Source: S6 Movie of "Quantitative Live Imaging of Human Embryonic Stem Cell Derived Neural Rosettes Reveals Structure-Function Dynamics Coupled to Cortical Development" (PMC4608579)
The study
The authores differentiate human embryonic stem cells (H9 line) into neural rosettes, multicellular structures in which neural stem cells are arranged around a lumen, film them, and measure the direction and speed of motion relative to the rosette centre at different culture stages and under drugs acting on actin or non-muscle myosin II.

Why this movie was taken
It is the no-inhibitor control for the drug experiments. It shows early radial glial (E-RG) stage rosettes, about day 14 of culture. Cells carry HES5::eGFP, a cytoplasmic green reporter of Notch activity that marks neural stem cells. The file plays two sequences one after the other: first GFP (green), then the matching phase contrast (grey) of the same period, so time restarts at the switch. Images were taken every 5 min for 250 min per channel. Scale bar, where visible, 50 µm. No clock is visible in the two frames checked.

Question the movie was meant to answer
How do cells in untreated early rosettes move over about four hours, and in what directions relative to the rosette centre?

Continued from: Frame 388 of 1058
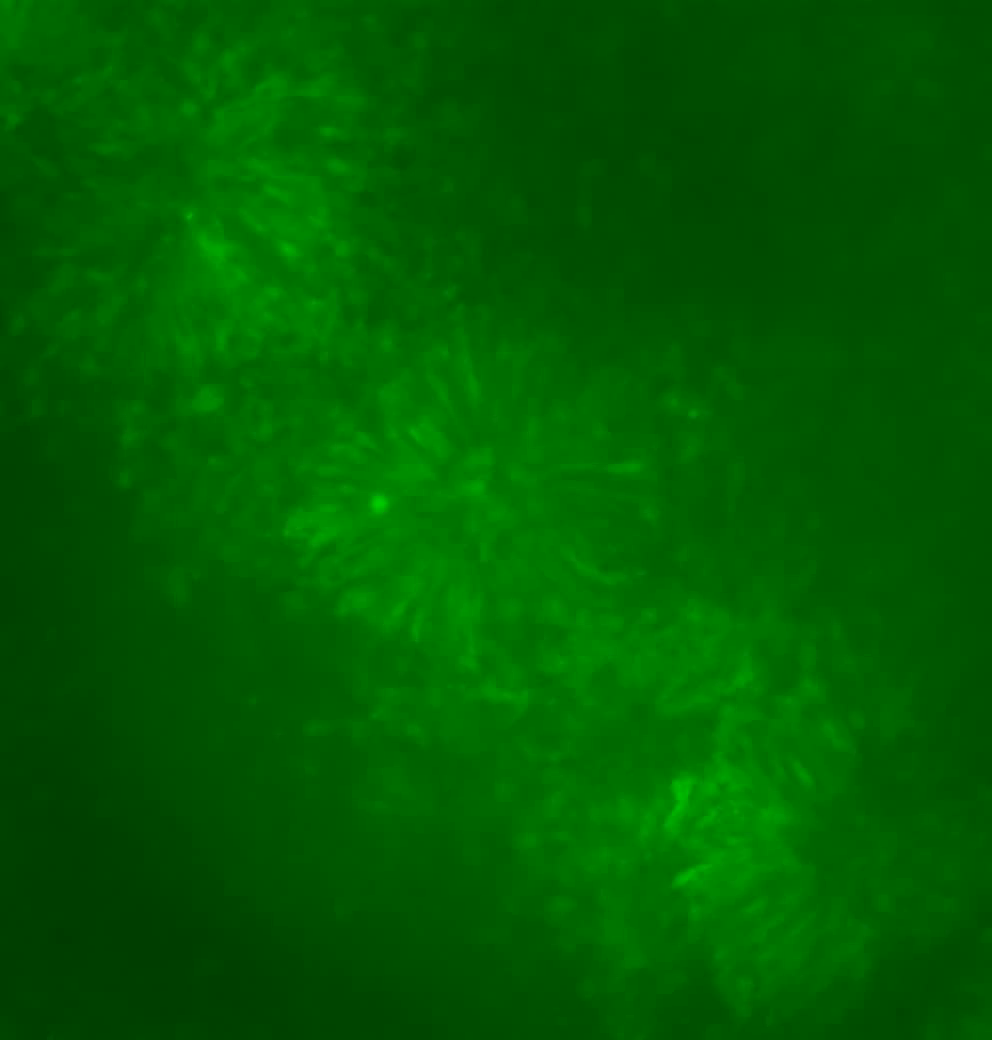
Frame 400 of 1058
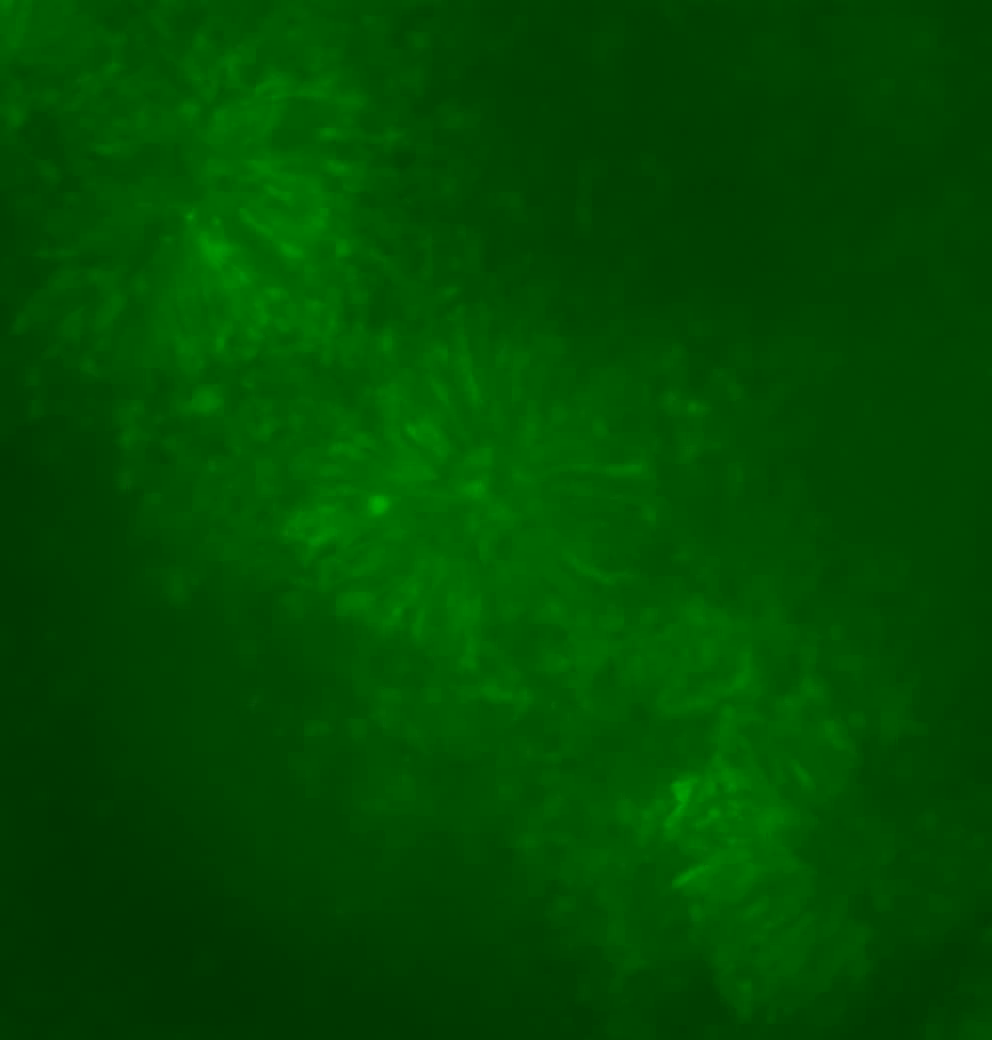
The neural stem cells stay anchored in their rosettes and make only small shape changes, over what is probably one more 5-minute recording step. In the lowest rosette, the wide end of the bar-shaped cell becomes more wedge-like above its narrow tail, without the cell leaving the basal edge. The third cell keeps its outward taper, but its GFP is no longer clearly concentrated at the outer tip. That weakens my suggestion of cytoplasm entering a basal process and makes a focus shift more likely.

In the upper rosette, a GFP-filled profile near the centre now reads as a longer, slender radial streak. It could be a process extending or simply more of the same cell coming into focus, so it does not show radial travel. The middle rosette's sphere remains single and midway along the radius, so whether it is a mitotic cell, a dying cell or a fragment stays open. The overall dimming includes the background, so it again says nothing about Notch activity.

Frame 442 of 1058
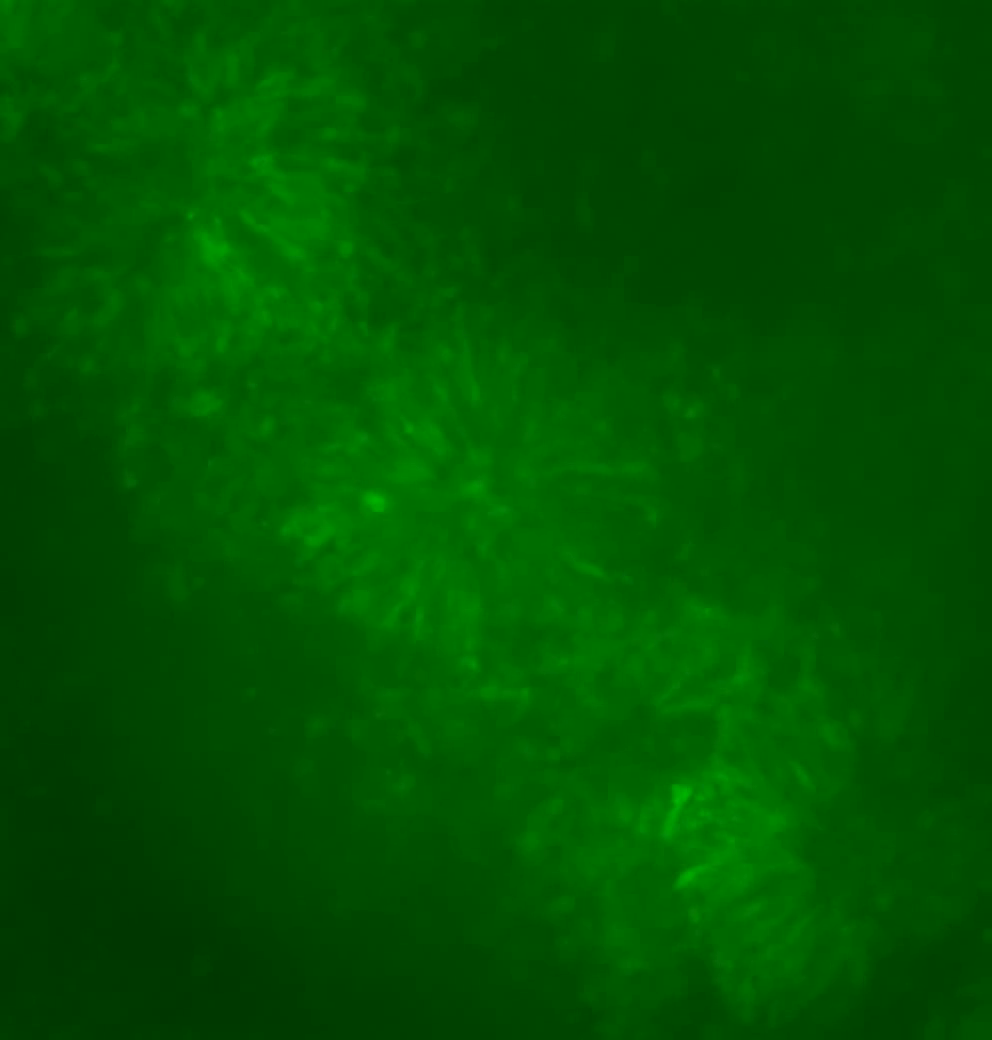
Cells in the lowest rosette keep reshaping along the basal edge without net radial travel, over probably about 20 minutes. The bar-shaped cell's GFP-filled tail gradually becomes straighter and more continuous, leaving a compact wedge on a slim stalk. Cytoplasm may be filling a process while the cell body stays put, though the cell rotating into focus would look much the same. The third cell's outward taper shortens into a blunter end, which again argues against steady growth of a basal process.

In the middle rosette, the sphere begins to elongate after about 45 minutes as a near-perfect circle, with at most a very slight outward shift. Losing its roundness without fragmenting suggests a cell leaving a rounded state rather than one breaking up. However, no two daughters are resolved and it never reached the lumen, so a non-apical mitosis, a temporary swelling and a dying cell all remain possible. The surrounding spokes keep their common centre, consistent with intact apical anchorage.

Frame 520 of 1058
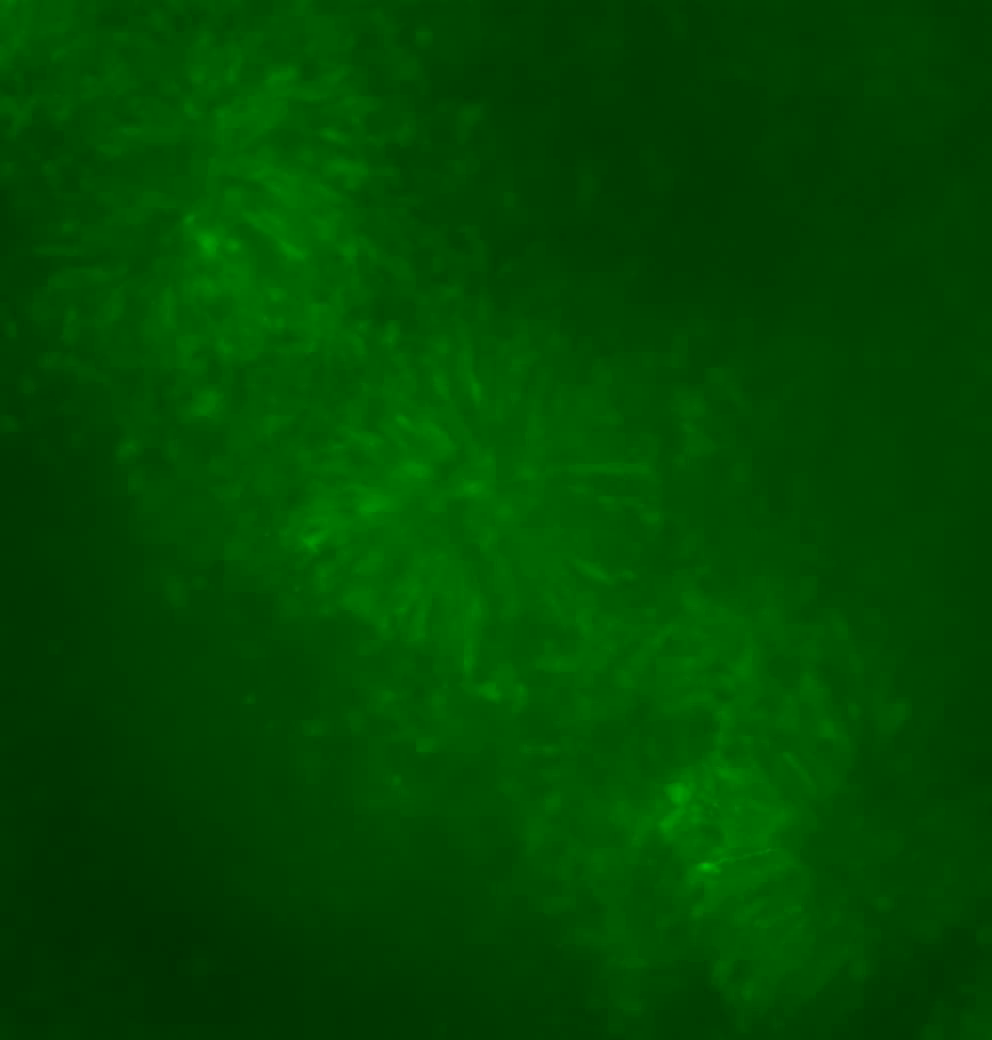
A neural stem cell in the lowest rosette draws its contents into a compact body and moves inward, over the last 15 of probably about 35 minutes. The third cell's blunt end first stays almost in place while becoming denser, then shifts step by step over the last three recordings, by about a tenth of its distance to the presumed apical centre, with a hair-thin GFP-filled process pointing that way. A cell body advancing along its apical process in interkinetic nuclear migration would look like this. A thin process in the middle rosette sharpens in the last step, so focus may explain how crisp the process looks, but a single focus change does not readily explain a gradual shift.

The bar-shaped cell's wedge and stalk separate early into a rounded knob and a lower patch, both staying basal. These may be two overlapping cells rather than a division.

In the middle rosette, the former sphere dims, widens and merges into a radial streak. No fragments appear, which weakens the case for a dying cell, and no separate daughters are resolved. Re-elongation after a temporary swelling or after a division lying along the line of sight would both look like this.

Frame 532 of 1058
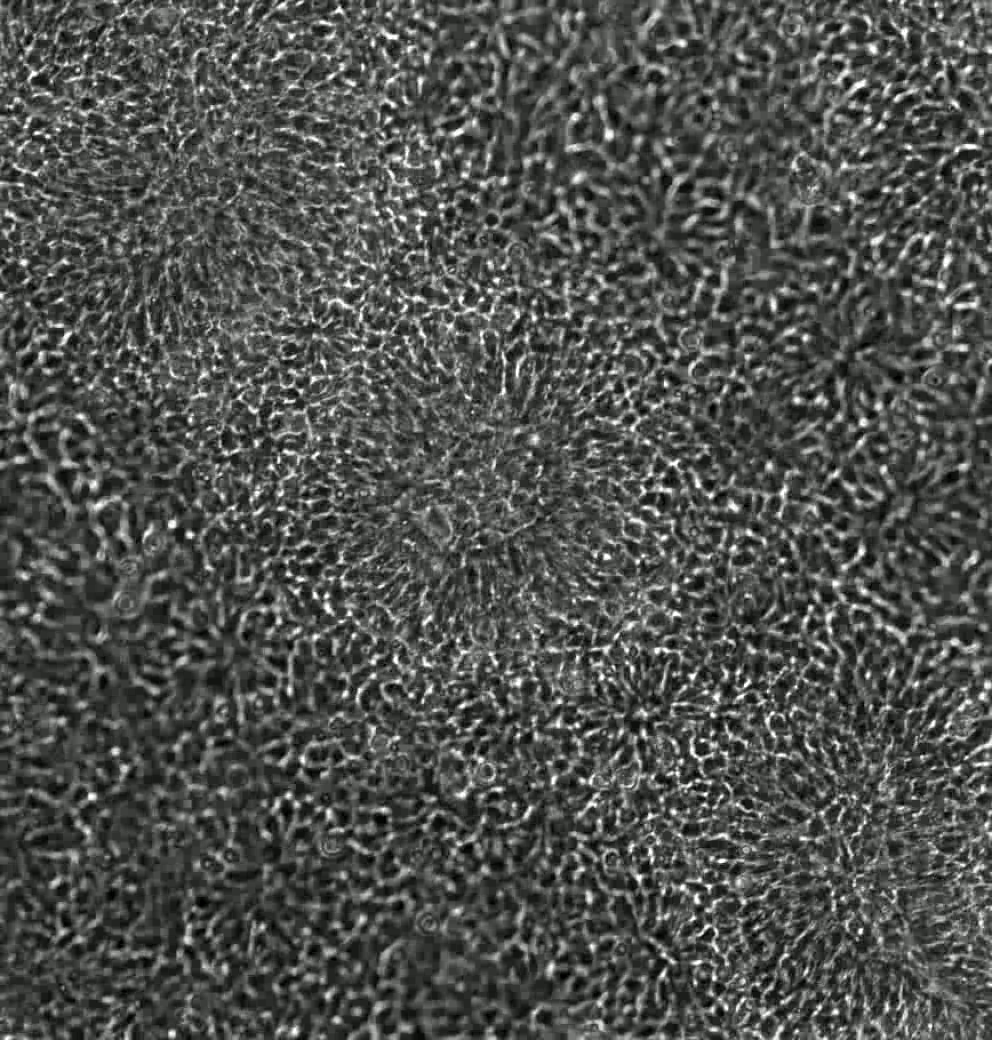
Neural stem cells did not reorganise here. The GFP sequence ends with no clear cell movement, and the recording returns to its start in phase contrast, where refractive-index differences outline all cells, whether or not they express the reporter. The same three large rosettes appear, with slender, tightly packed cells radiating from their centres, so the polarised epithelium includes more than the bright HES5 cells.

In the lowest rosette, cells converge beyond the bright knots, on the side toward which their fine processes pointed. This supports reading the dense ends as basal and the inward step as apical-directed, and suggests the brightest cells occupied mainly one flank.

Several smaller rosettes also appear. The one between the middle and lowest lies in tissue that carried substantial HES5::eGFP, but those on the far side of the middle rosette lie where the signal was only about a third as strong. Notch signalling is needed to maintain mouse stem-cell rosettes (PMC3651093), so these cells probably keep some Notch activity, with a weak reporter or a position out of GFP focus. A small outlined space near the middle rosette's centre could be lumen or an overlying cell.

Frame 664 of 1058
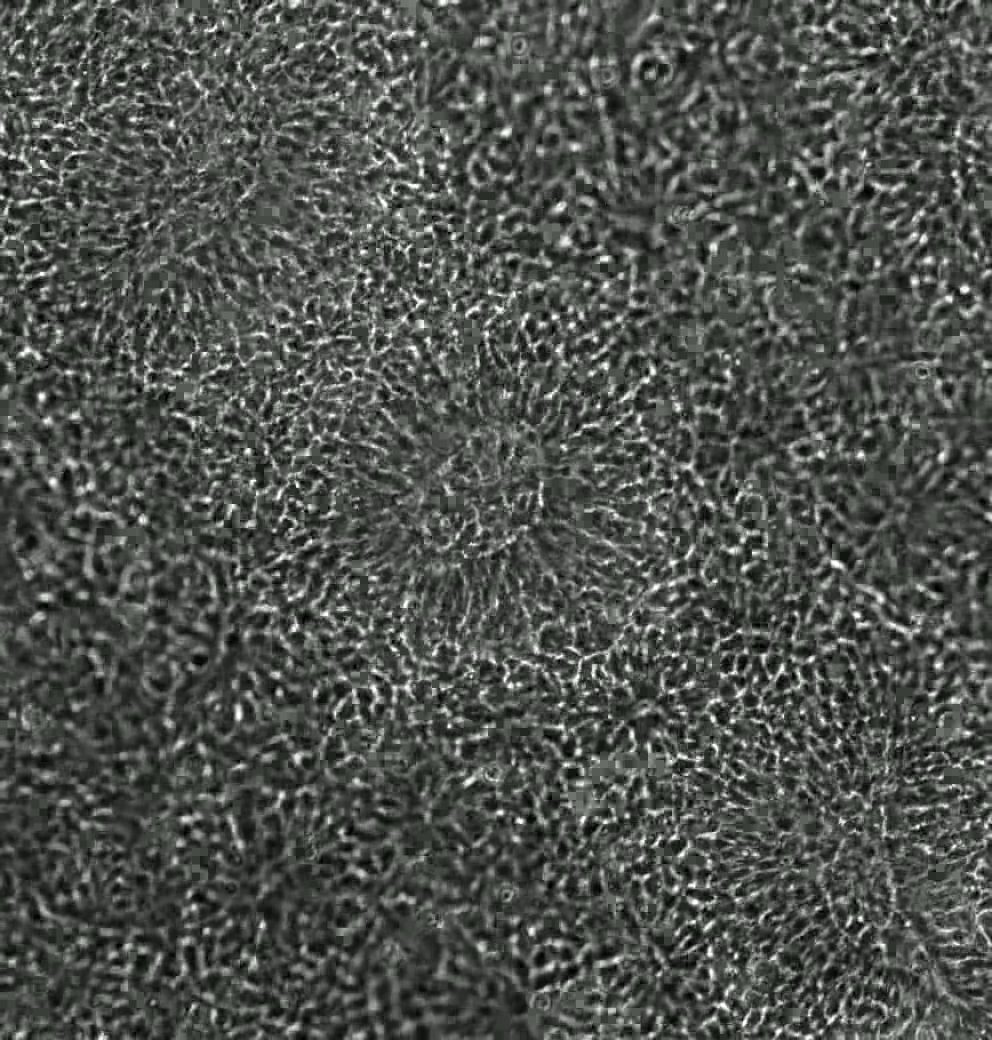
The neural stem cells keep reshaping and shifting along their spokes inside rosettes whose centres stay fixed, over probably about an hour of this replayed period. Around the middle rosette the fine outlines move about 1.5 times as much along the radius as across it, with inward and outward steps nearly balanced. Outlines outside the rosettes show almost no preferred axis. Anchored apical junctions with cell bodies sliding along the apicobasal axis would produce this, as in interkinetic nuclear migration, which in zebrafish retina is largely stochastic (PMC2791877). The outlines are too crowded to follow one cell all the way.

At the middle rosette's centre, a mosaic of small profiles, perhaps apical ends seen end-on, becomes bordered on one side by a curved line. It shows from about 20 minutes and is strong by 50 to 60, probably the apical junctions or lumen edge coming into focus. The outlined space seen at the start has gone, so it was more likely an overlying cell or debris than a lumen.

The small rosettes beyond the middle one keep converging spokes for most of the interval and become less crisp toward its end. Loss of focus or image compression explains that better than disassembly.

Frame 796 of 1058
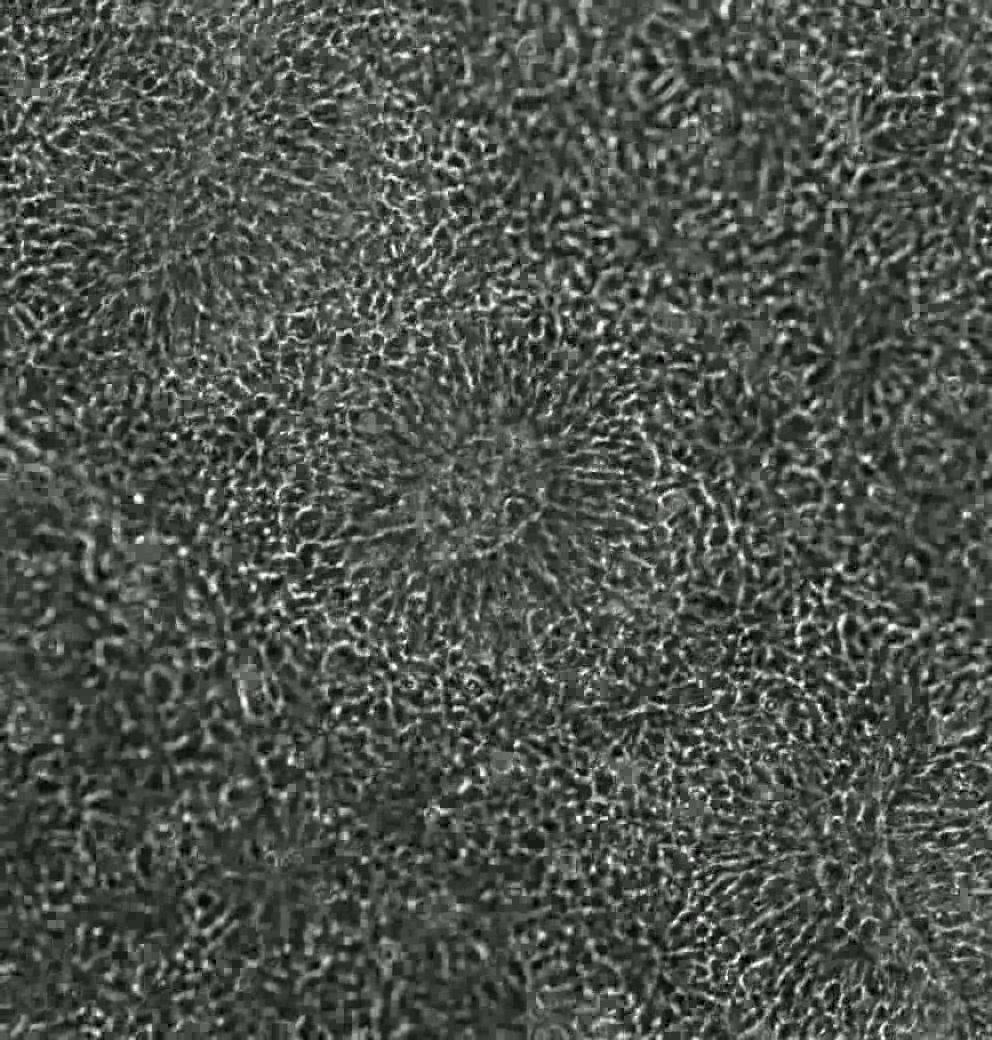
Neural stem cells keep shifting around fixed apical centres, over probably about an hour. Around the middle rosette, the fine outlines still move more along the spokes than across them, with small steps both inward and outward and the spokes converging on the same place. The curved line bordering its central mosaic persists throughout, as a stable apical boundary should. Just inside it a rounded outline becomes clear about halfway through and stays for the remaining half hour or so. That could be a cell rounding near the lumen, where progenitors usually divide, or an overlying cell; no division is visible.

Among the small rosettes on the far side of the middle one, spokes sharpen around one compact centre midway through and stay recognisable. A neighbour keeps its converging cells for most of the hour and becomes indistinct only at the end. Continuous apical constriction could tighten the first, but focus explains both better, since textures across that area soften together. The sharpening supports my earlier view that these rosettes had not disassembled.

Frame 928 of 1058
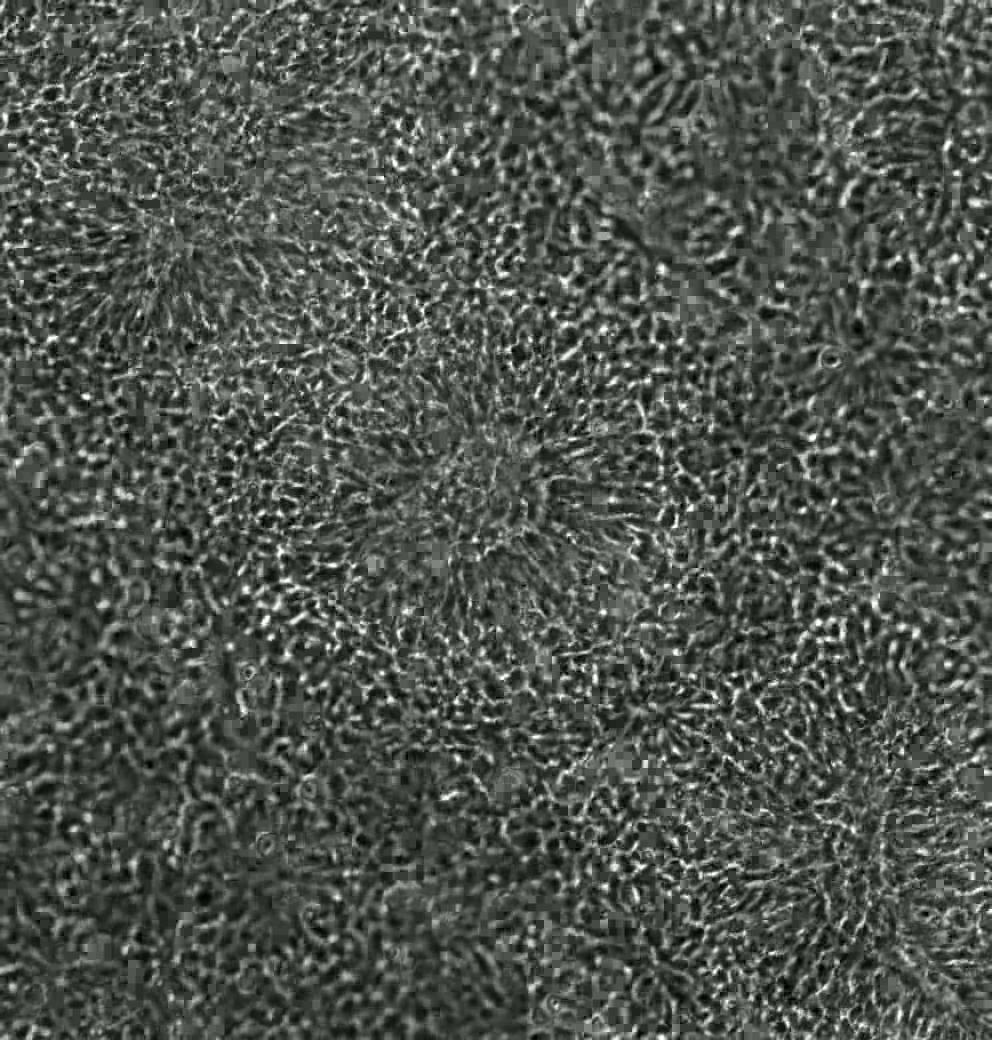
Neural stem cells continue to shift within anchored rosettes, and over probably about an hour a compact round body appears beside the apical centre of one small rosette on the far side of the middle one. It becomes clear about 20 minutes in and stays as a refractile ring for the remaining 40. A progenitor rounding up to divide at the lumen would fit that position, but no chromosome plate or daughters are visible. A second, fainter ring appears early beside the neighbouring small rosette's centre, and a similar one has lain between rosettes since the start, so dying or loosely overlying cells are at least as likely.

Spokes around the first centre remain recognisable, consistent with stable apical junctions. A bright radial profile beside it barely moves for roughly 40 minutes before fading, so not every outline reports radial travel.

In the middle rosette, the rounded outline inside the apical border sharpens into an arch with a straight partition beside it at about 160 to 175 minutes, then is lost. Two adjoining cells would look like this, so it is not a demonstrated division. Where the GFP sphere lay, phase shows only an ordinary dark, rounded profile without a refractile rim, which favours a living rounded cell over a shrunken dying one. The small rosette between the middle and lowest shows clearly converging cells again, probably because focus improved.

